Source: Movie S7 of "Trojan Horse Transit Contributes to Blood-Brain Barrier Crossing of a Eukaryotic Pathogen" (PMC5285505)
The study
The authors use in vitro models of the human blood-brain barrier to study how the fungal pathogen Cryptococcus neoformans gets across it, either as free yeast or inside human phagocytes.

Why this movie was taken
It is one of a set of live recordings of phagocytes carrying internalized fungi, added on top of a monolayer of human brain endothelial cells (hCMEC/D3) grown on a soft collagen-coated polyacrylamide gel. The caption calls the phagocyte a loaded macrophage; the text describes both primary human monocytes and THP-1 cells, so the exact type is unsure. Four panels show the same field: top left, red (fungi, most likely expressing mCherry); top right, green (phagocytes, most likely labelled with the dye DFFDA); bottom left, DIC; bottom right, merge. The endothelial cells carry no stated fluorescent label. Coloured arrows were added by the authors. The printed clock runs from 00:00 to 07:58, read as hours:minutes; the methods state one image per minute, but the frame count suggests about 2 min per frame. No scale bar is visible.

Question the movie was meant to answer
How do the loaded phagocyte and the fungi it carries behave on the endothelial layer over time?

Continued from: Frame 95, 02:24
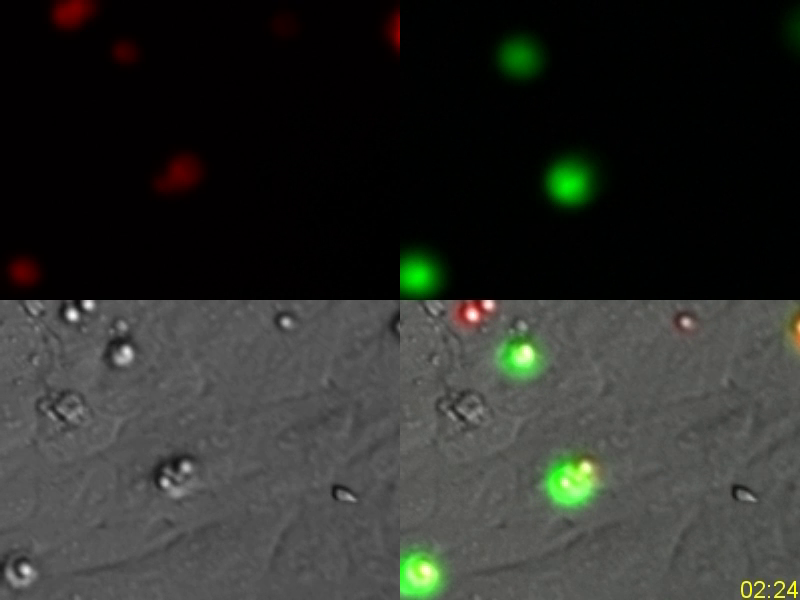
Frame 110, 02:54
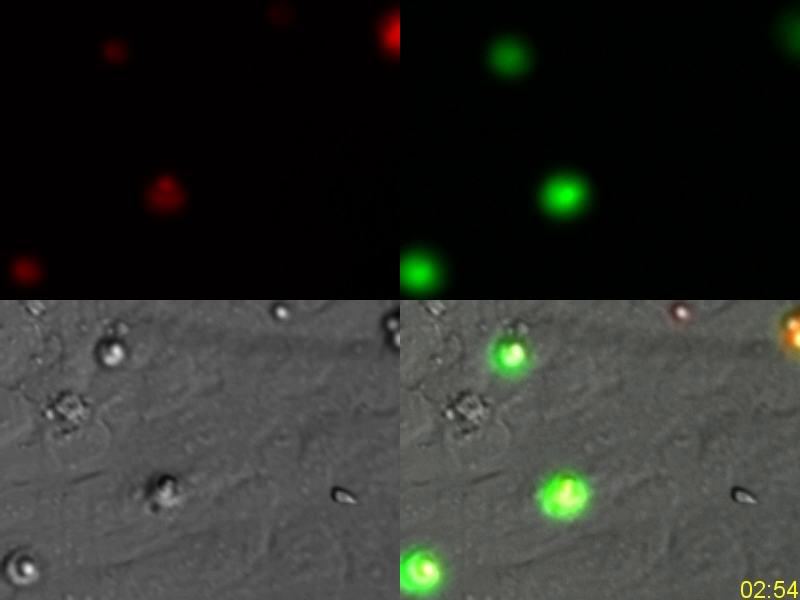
The arrowed phagocyte finishes compacting and now probably sits partly or wholly within the endothelial layer. By 02:34 its DFFDA footprint is about a third smaller than at 02:06, its dye peak is rising to about a third higher, and the small footprint then holds. Total dye hardly changes, so this is redistribution or a drop into the focal plane, not lysis. The smaller phagocyte's footprint changes by only about a tenth. In this study's two captioned crossings, the footprint falls by a third or more as the peak rises by about a quarter. Still, DIC shows no pore, and contraction on top of the layer could look similar.

Its cargo turns as this happens. From about 02:38 the smaller mCherry-labelled body passes across the larger one and comes out on another flank by 02:54, probably through rolling of the host or cytoskeletal movement of the phagosomes. In DIC the overlapping bodies form a darker, blurred cluster, while the other loaded phagocytes stay refractile.

The smaller phagocyte creeps about a third of its width with its fungus, and the heavily loaded cell slides back into view. An mCherry-positive pair without DFFDA near the smaller phagocyte, probably free or budding yeast, is gone by 02:28, consistent with drift without uptake.

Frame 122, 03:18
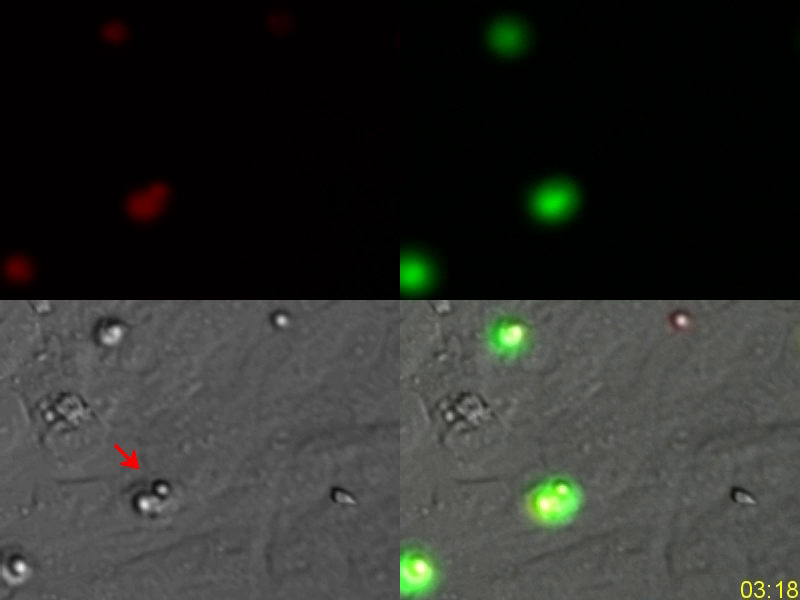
The arrowed phagocyte is moving its cargo outward: the paired mCherry bodies shift about twice as far as the centre of the dye-filled cell and turn until the larger one reaches the host margin. This happens gradually from about 02:58, while the DFFDA outline becomes oval along the same axis. Phagosome transport or host contraction could do this, but so could slow rolling. A peripheral fungus might precede expulsion, yet its signal still overlaps the host and stays joined to the smaller body, so release is not shown. The pair may be mother and bud, though two yeasts remain possible.

The DFFDA footprint stays as small as at 02:54, so the probable settling into the layer has not reversed. In DIC the fungal bodies become crisp and refractile again, most simply because they no longer overlap. A faint dark contour appears along the host's flank at 03:16–03:18, beside the authors' arrow; this may be a thin edge of host or endothelial membrane, but no gap opens.

The smaller phagocyte moves over half its width, carrying its fungus, opposite to the free yeast's slight shift. This favours some self-driven motility over uniform flow. The heavily loaded cell leaves the field.

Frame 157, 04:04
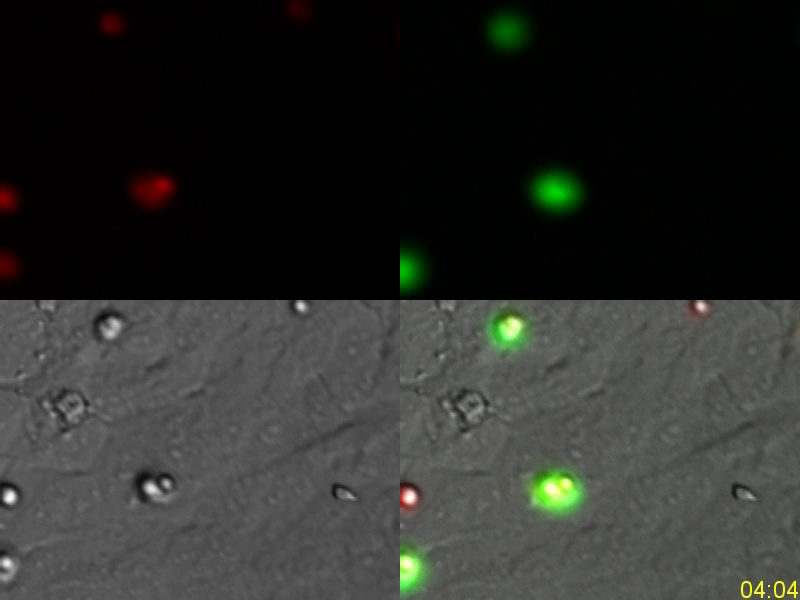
The arrowed phagocyte is holding on to its fungi: the peripheral cargo did not go on to expulsion. The mCherry-labelled pair keeps its outward position until about 03:40, then turns and draws back toward the centre of the DFFDA-filled body, most clearly from 03:52, while the host shifts by roughly a fifth of its width. Phagosome repositioning or slow rolling could do this; the possible prelude to vomocytosis I raised at 03:18 is now weaker. The smaller body's signal rises by about half while the larger one's barely changes, so the smaller is probably coming into better focus. The dye footprint stays compact, so the host shows no sign of backing out.

A very faint, round DFFDA body lies beside this cell from 03:32 to 03:42, near the authors' white arrow. It carries no visible fungus, is separate from the host and drifts roughly a host width before vanishing by 03:44. A shed vesicle or drifting fragment fits this better than a host process.

The lower-left phagocyte creeps partly out of view. An mCherry-positive body without DFFDA arrives near it by 04:04, probably a drifting free yeast. Endothelial edges sharpen and shift around the granular cell, suggesting slow membrane remodelling, but no gap is evident.

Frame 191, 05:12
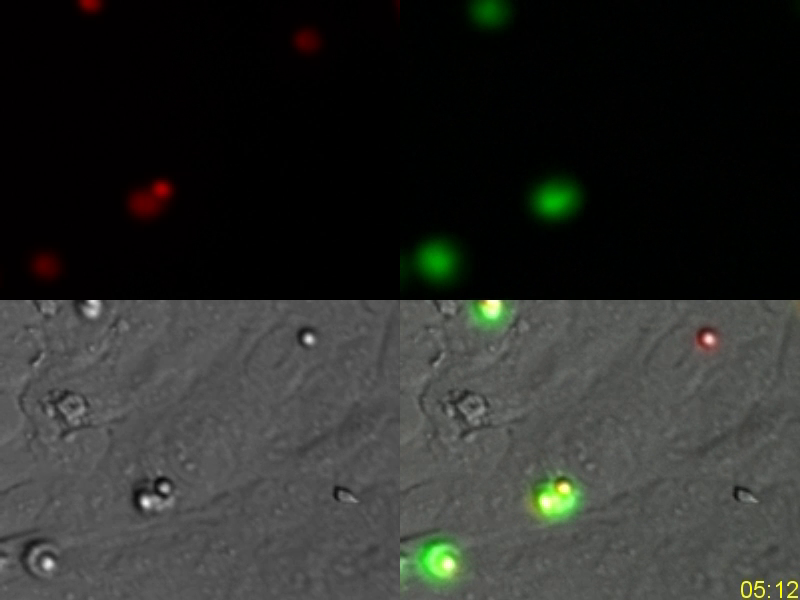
The arrowed phagocyte keeps its cargo, but the pair inside it is rearranging. The smaller, brighter mCherry body moves to the host margin from about 04:26, while the larger, dimmer one lies toward the opposite flank, so by 05:12 they look more clearly separate. The DFFDA-filled body barely shifts. Slow rolling could turn the pair flat into view, or a bud could be separating from its mother. With no visible growth of the smaller body, rolling seems the simpler reading. The smaller body still overlaps host dye, so expulsion is not shown.

The lower-left phagocyte reverses its outward run, moving about a body width inward, mostly by 04:38, with its fungus offset toward the leading side. The smaller phagocyte creeps out past the upper edge, while the free yeast near that edge moves into the field. Uniform flow cannot explain this, but local endothelial motion could contribute. Endothelial edges sharpen and shift, yet no gap or entry appears.

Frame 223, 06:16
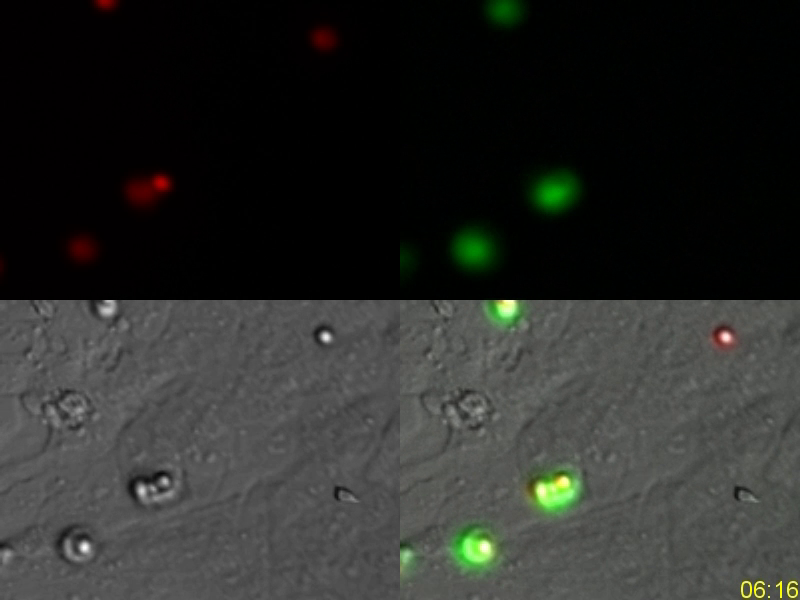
The lower-left phagocyte keeps up its inward run, carrying its fungus nearly another body width across the endothelium and closing on the arrowed cell. Its mCherry body stays toward the leading side, so the host is not simply rolling end over end. Sliding or weak crawling fits better, although the cell remains round with no visible front. Another dye-labelled, fungus-bearing cell edges into view behind it.

Some passive transport is likely: the free yeast and the upper phagocyte shift together by a similar, smaller amount, mostly by 05:44, while monolayer landmarks stay put. The lower-left cell moves about twice as far, so any self-driven part is clearest there.

The arrowed phagocyte moves only about a sixth of its width. Its larger fungal body swings toward the host margin while the smaller keeps its offset, and their spacing barely changes. That weakens the idea of a separating bud. Both still overlap host dye, so neither expulsion nor lysis is evident. Endothelial contours shift beside it, probably from slow membrane movement, without a gap or entry.

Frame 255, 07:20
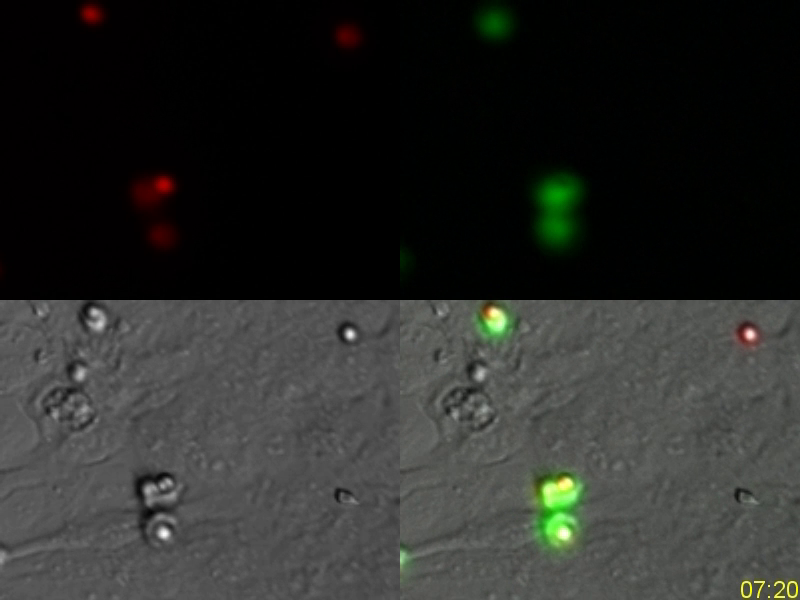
The lower-left phagocyte has reached the arrowed one, and two loaded hosts now touch. It covers about two body widths, fastest before 06:38 and slowing as they meet, while the arrowed cell barely moves. Such contact could allow direct fungal transfer, but each DFFDA-filled body remains distinct and keeps its own mCherry-labelled cargo, so neither transfer nor host fusion is evident. Chemotaxis toward the neighbour is possible, though a chance encounter would look the same.

Uniform flow does not explain the approach, because the free yeast and the upper phagocyte move apart. Still, a tapered endothelial ridge sharpens roughly along the traveller's path, and a shifting cell edge might have guided or carried it.

A stretch of unlabelled layer between the granular cell and the upper phagocyte undergoes sudden blebbing: flat at 06:46, it is bubbled by 06:48 and drawn into a small refractile body by 06:52, while the granular cell's outline sharpens. Such abrupt contraction suggests an endothelial cell that is dying or detaching, though its identity is unsure. The body carries neither dye nor fungus, and the upper phagocyte keeps both, so this is not a host releasing its load. No phagocyte visibly enters the monolayer in this interval.

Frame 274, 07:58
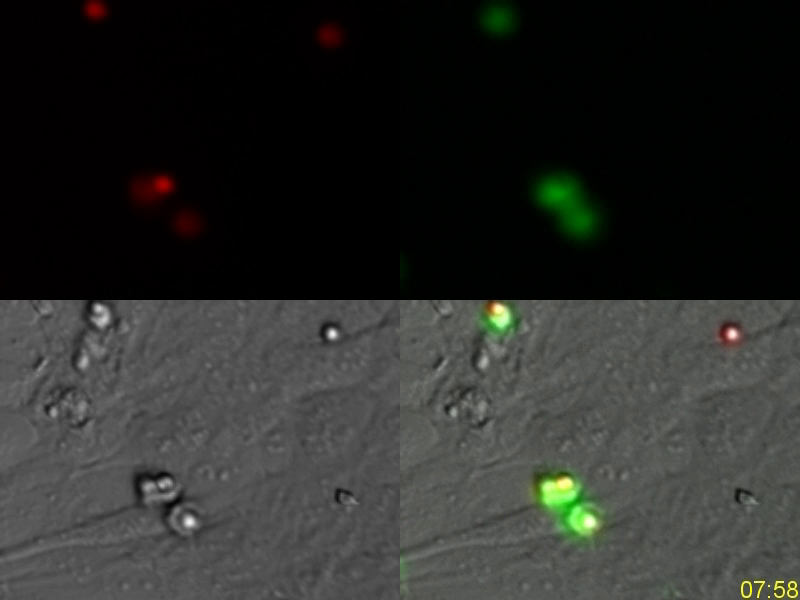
The incoming phagocyte does not stop on contact but slides around the arrowed cell's flank, still touching it. It moves roughly three quarters of a body width, mostly after 07:32, and carries its fungus along. The arrowed cell barely moves. The two DFFDA bodies and their mCherry cargoes stay distinct, so contact produced no visible transfer or fusion.

The tapered endothelial ridge now broadens and reaches the point where the two hosts meet, which strengthens the idea that a moving endothelial edge helps push or guide the traveller. The free yeast shifts about half a phagocyte width the opposite way, with an endothelial contour sharpening beside it, so local movements of the layer could explain both better than uniform flow. Self-driven crawling remains possible. The unlabelled refractile remnant of the cell that blebbed at 06:48 becomes elongated and irregular, so it is still deforming or partly respreading.

The recording ends with the tracked phagocytes loaded. The traveller is round, while the arrowed cell is angular and two-lobed around its fungi, as it would be if held within or beneath the layer; without z-sections or endothelial labels its depth is unproven. No clear expulsion or lysis was seen.

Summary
Human phagocytes carrying *Cryptococcus* rest on a brain endothelial monolayer. To cross, leukocytes generally adhere, flatten, crawl and pass between or through endothelial cells, and a fungus inside one could ride along. Here a loaded phagocyte probably settled from the medium by 00:04. The arrowed cell bulged at 00:18, but this faded without clear spreading. From about 00:44 the phagocytes crept slowly, with pauses and reversals, carrying their fungi; weak motility is likely, with currents and endothelial movement contributing. Between 02:10 and 02:34 the arrowed cell alone compacted sharply and stayed compact, probably entering the endothelial layer, while its two fungal bodies turned inside it; one reached the margin by 03:18 and drew back by 04:04. From 04:26 to 07:20 the lower-left phagocyte moved inward to touch it, and by 07:58 slid around its flank. At 06:48 an unlabelled cell, probably endothelial, blebbed and shrank. DFFDA declined in all hosts together early on, probably from bleaching or dye loss, while tracked cells kept their mCherry-labelled cargo.

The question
Partly. Loaded phagocytes move slowly and retain their fungi for hours (00:18, 01:10, 03:18, 07:58), and contact between two loaded hosts (07:20–07:58) brought no visible transfer. I saw no clear expulsion or lysis. Crossing by the arrowed host is likely but not proven. Soon after the authors' 02:00 arrows, its DFFDA footprint fell by about a third and its dye peak rose by about a third, and the footprint stayed small to 06:40, before a neighbour's dye overlapped it. The smaller phagocyte showed no such step. In this study's two captioned crossings, similar arrows precede the same kind of change, and the authors' group reports crossing through transendothelial pores [PMC5730104]. Contraction on top of the layer could look similar; without endothelial labels or z-sections, neither the pore nor the depth is shown.

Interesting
1. The fungi do not visibly multiply. The lower-left host and the free yeast each show one body at 00:18 and 07:58, although growing *Cryptococcus* often divides within a few hours at 37 °C. The fungi may be growth-arrested, slow or dead. Confidence is moderate, since hidden buds are possible. Test by marking mother cell walls before loading, counting unmarked daughters and plating for viability.

2. An unlabelled part of the layer blebs within two minutes at 06:48 and shrinks to a refractile body by 06:52. An endothelial cell may be dying or detaching, which would open the barrier locally. The blebbing is clear, its cause and cell type unknown. Test with a death reporter and a junction label in the endothelium, with and without loaded phagocytes.

3. A drifting yeast touches the arrowed phagocyte from 02:02 to 02:06 and is off it by 02:08, without uptake. Its capsule, missing opsonins, brief contact or an already occupied host could explain this. The contact is fairly clear, the cause unknown. Test with acapsular or opsonised yeast and empty hosts, under controlled contact times.

